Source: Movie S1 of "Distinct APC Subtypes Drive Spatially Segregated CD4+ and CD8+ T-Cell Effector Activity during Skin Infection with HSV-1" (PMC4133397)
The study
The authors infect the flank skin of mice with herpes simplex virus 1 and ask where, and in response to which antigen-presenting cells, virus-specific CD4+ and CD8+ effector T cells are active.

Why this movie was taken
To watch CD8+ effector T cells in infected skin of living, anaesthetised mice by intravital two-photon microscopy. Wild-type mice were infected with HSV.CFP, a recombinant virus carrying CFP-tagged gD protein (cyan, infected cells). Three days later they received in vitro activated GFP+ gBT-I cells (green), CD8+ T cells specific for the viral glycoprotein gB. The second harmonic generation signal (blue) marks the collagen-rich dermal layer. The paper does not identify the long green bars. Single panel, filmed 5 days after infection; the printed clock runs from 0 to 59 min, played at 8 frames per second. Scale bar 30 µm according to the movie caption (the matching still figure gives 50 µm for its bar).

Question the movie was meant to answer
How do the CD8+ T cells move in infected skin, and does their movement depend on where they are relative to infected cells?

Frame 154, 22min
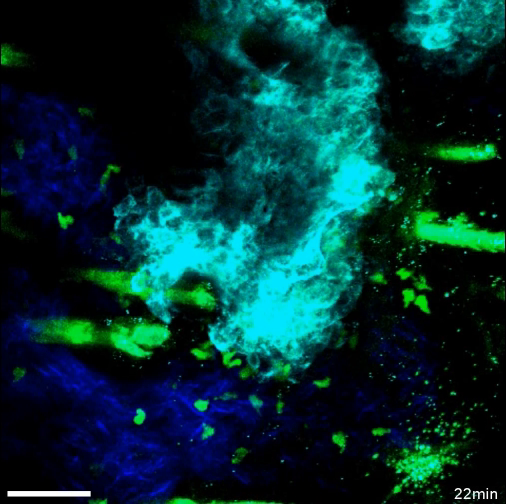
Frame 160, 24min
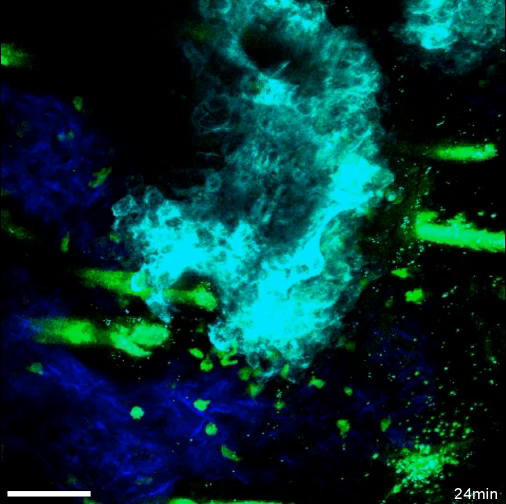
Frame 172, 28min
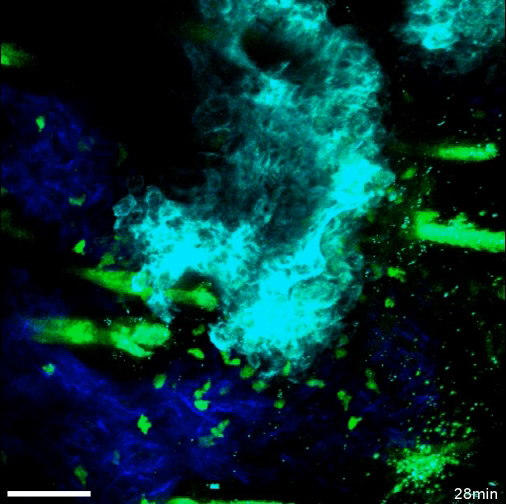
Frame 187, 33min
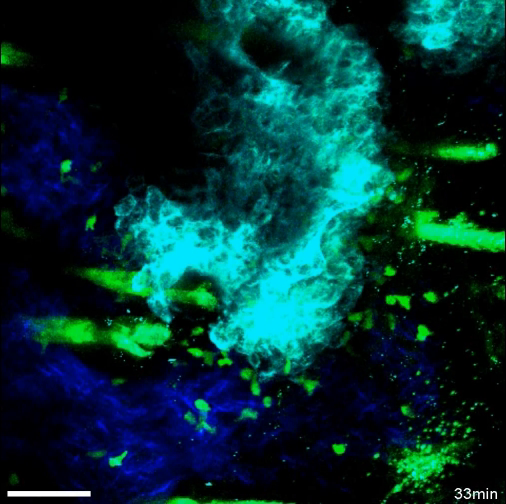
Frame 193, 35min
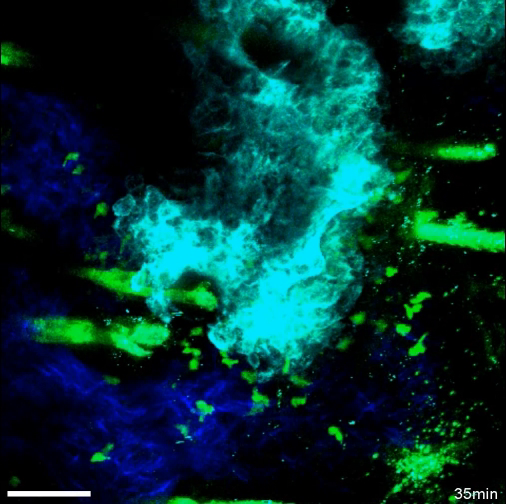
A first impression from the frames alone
A narrow T-cell body stays wedged end-on into the infected edge for about half an hour. Frames: from about 20 to 54 min a thin, finger-like GFP body lies roughly perpendicular to the infected edge, between gD outlines, at almost the same place in successive panels while neighbours arrive, reshape and leave. It widens at its base at times (37-38, 47-49 min) and becomes indistinct near 57 min. The notes recorded only brief flattening at this edge, so this may be the longest apparent direct contact with infected cells in the movie. Knowledge: T cells squeezing between epithelial cells become thin, and antigen-engaged killers can arrest. Inference: this could be a cell stalled while entering the sheet, a prolonged engagement, or one gap used by successive cells. Infected neighbours show no clear loss. The CFP is near saturation and depth is unresolved, so true insertion is not shown.

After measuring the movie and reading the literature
A slim T cell creeps into infected skin
One virus-specific killer T cell stands end-on at the edge of herpes-infected skin and creeps inwards for about half an hour, and a second T cell then moves up the same line, but in a flattened movie neither can be shown to lie between infected cells.

The key test, whether the cell lies in the plane of the infected cells, cannot be run: the paper calls its matching still a maximum projection and no stack is supplied. What can be seen is a slim killer T cell standing end-on at the lower infected edge and creeping inwards.

At 0-3 min the site has no T cell. A dim one arrives at about 4-10 min and is slim and upright by 12 min. From 23 to 36 min it stands alone with about one cell's worth of green (8674 against 9493 for free cells) in a narrower outline. That shape is uncommon, not unique: 6 of 123 free-cell detections are as slim. What stands out is persistence. Of 19 columns along the edge, only this one holds green inside the border for 40 min; the next longest run is 13 min. A round T cell just outside the edge nevertheless stays all 60 min, so the first reader's 'longest contact' fails.

The centre drifts inwards at 0.31 px/min. Net motion exceeds a fixed speck's, 5.0 against 0.3 px, but single steps do not.

The 40 min are not all one cell. One T cell touches the base at 37-39 min and separates again. Another settles there at 44-47 min and moves up the same axis by 53 min, while green in the site rises above one cell's worth. That is one probable follower, one that did not clearly follow, and one cell that passed beside the site in about 3 min. Five of 19 columns show repeated visits, so a special shared gap is not demonstrated. Nor is a pre-existing gap: early CFP there is middling for the edge, at the 38th-41st percentile.

Slow entry of one cell is therefore my best reading (about 55%), with over/under overlap and antigen arrest as live rivals. Cause is untested. Unchanged CFP along the path says little about killing, since keratinocytes in culture needed many hours (PMC4011687).

The paper reports slowing and swarming, not this event, but Fig. 7A, a mirrored crop matching 50 min, includes green at this site without comment. The match also puts the movie bar near 69 um, against the caption's 30.

Immune cells using weak spots into epidermis (PMC6581915) and slow, reshaped T cells in epidermis (PMC4099935) are known. What remains is one timed example with one possible follower. Stacks from the authors' other seven movies would decide it.

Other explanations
1. Arrest at the edge on antigen, without entry, about 20%. For: the paper's lower velocity near infected cells; the round cell staying 60 min. Against: steady net advance. It can coexist with entry. No signalling readout here.
2. Cell above or below the sheet, in a fold or groove, about 22%. For: projection; no special CFP gap; Fig. 7A side views show green near the lower face of the CFP layer. Against: slim shape held for at least 24 min on one axis.
3. Several short-lived cells throughout: under 10% for 12-36 min (no break at 1-min sampling). After 37 min more than one cell is likely.
4. Fixed autofluorescence, hair, bleed-through: under 3% (absent 0-5 min, moves, gone by 57 min). Late green rise inside the lesion weakens late intensity readings.

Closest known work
Nearest: PMC6581915 (opened, passages): zebrafish macrophages and neutrophils enter epidermis by burrowing or through pre-existing weak spots, some holes staying open. Same idea of crossing points; differs in cell type, species, no virus, and holes are shown there but not here.
PMC4133397 (source, opened): same site, slowing near infected cells.
PMC4099935 (opened, passages): T cells, effector or memory, become dendritic and slow in mouse epidermis, with keratinocyte connections suggested as obstacle. Nearest for T cells in skin; no entry sequence in the passages read.
PMC11971313 (opened, passages): mouse neutrophils enter epidermis mainly at hair follicles, about 3 against 4.2 um/min. Other cell type.
PMC7793284 (opened, passages): killer T-cell contacts average about 12 min, up to 40 min in vivo; half an hour is within range.
PMC4011687 (opened, passages): keratinocytes in culture died on average after 21 h of attachment, so no loss in 1 h is expected.
PMC8941121 (opened, passages): gut lymphocytes between epithelial cells in virus infection; no shared path in the passages read.
PMC9827561, PMC10407253 (search abstracts only): leukocyte crossing hotspots in endothelium.
Left as new: one timed example of a slim effector T cell creeping into an HSV-infected edge, with one possible follower.

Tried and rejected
Pre-existing CFP-poor gap: claimed in my first draft, withdrawn after ranking the site along the edge (38th-41st percentile). Shared-gap uniqueness: not supported, 5 of 19 columns have repeated episodes. Unusual thinness: weakened, 6 of 123 free detections are as slim. Fixed structure or bleed-through: rejected. Drift as cause: rejected on net motion, not on step size. Repeated frames: none beyond triplicates. 'Longest contact': rejected in projection (round cell 60 min; the map also flags x 227, y 356, 56 min, used by several bodies). The column count subtracts early green and looks only inside the edge, so it cannot register that round cell. CFP dip as a same-plane test: uninformative. Depth: not testable without the z-stack.

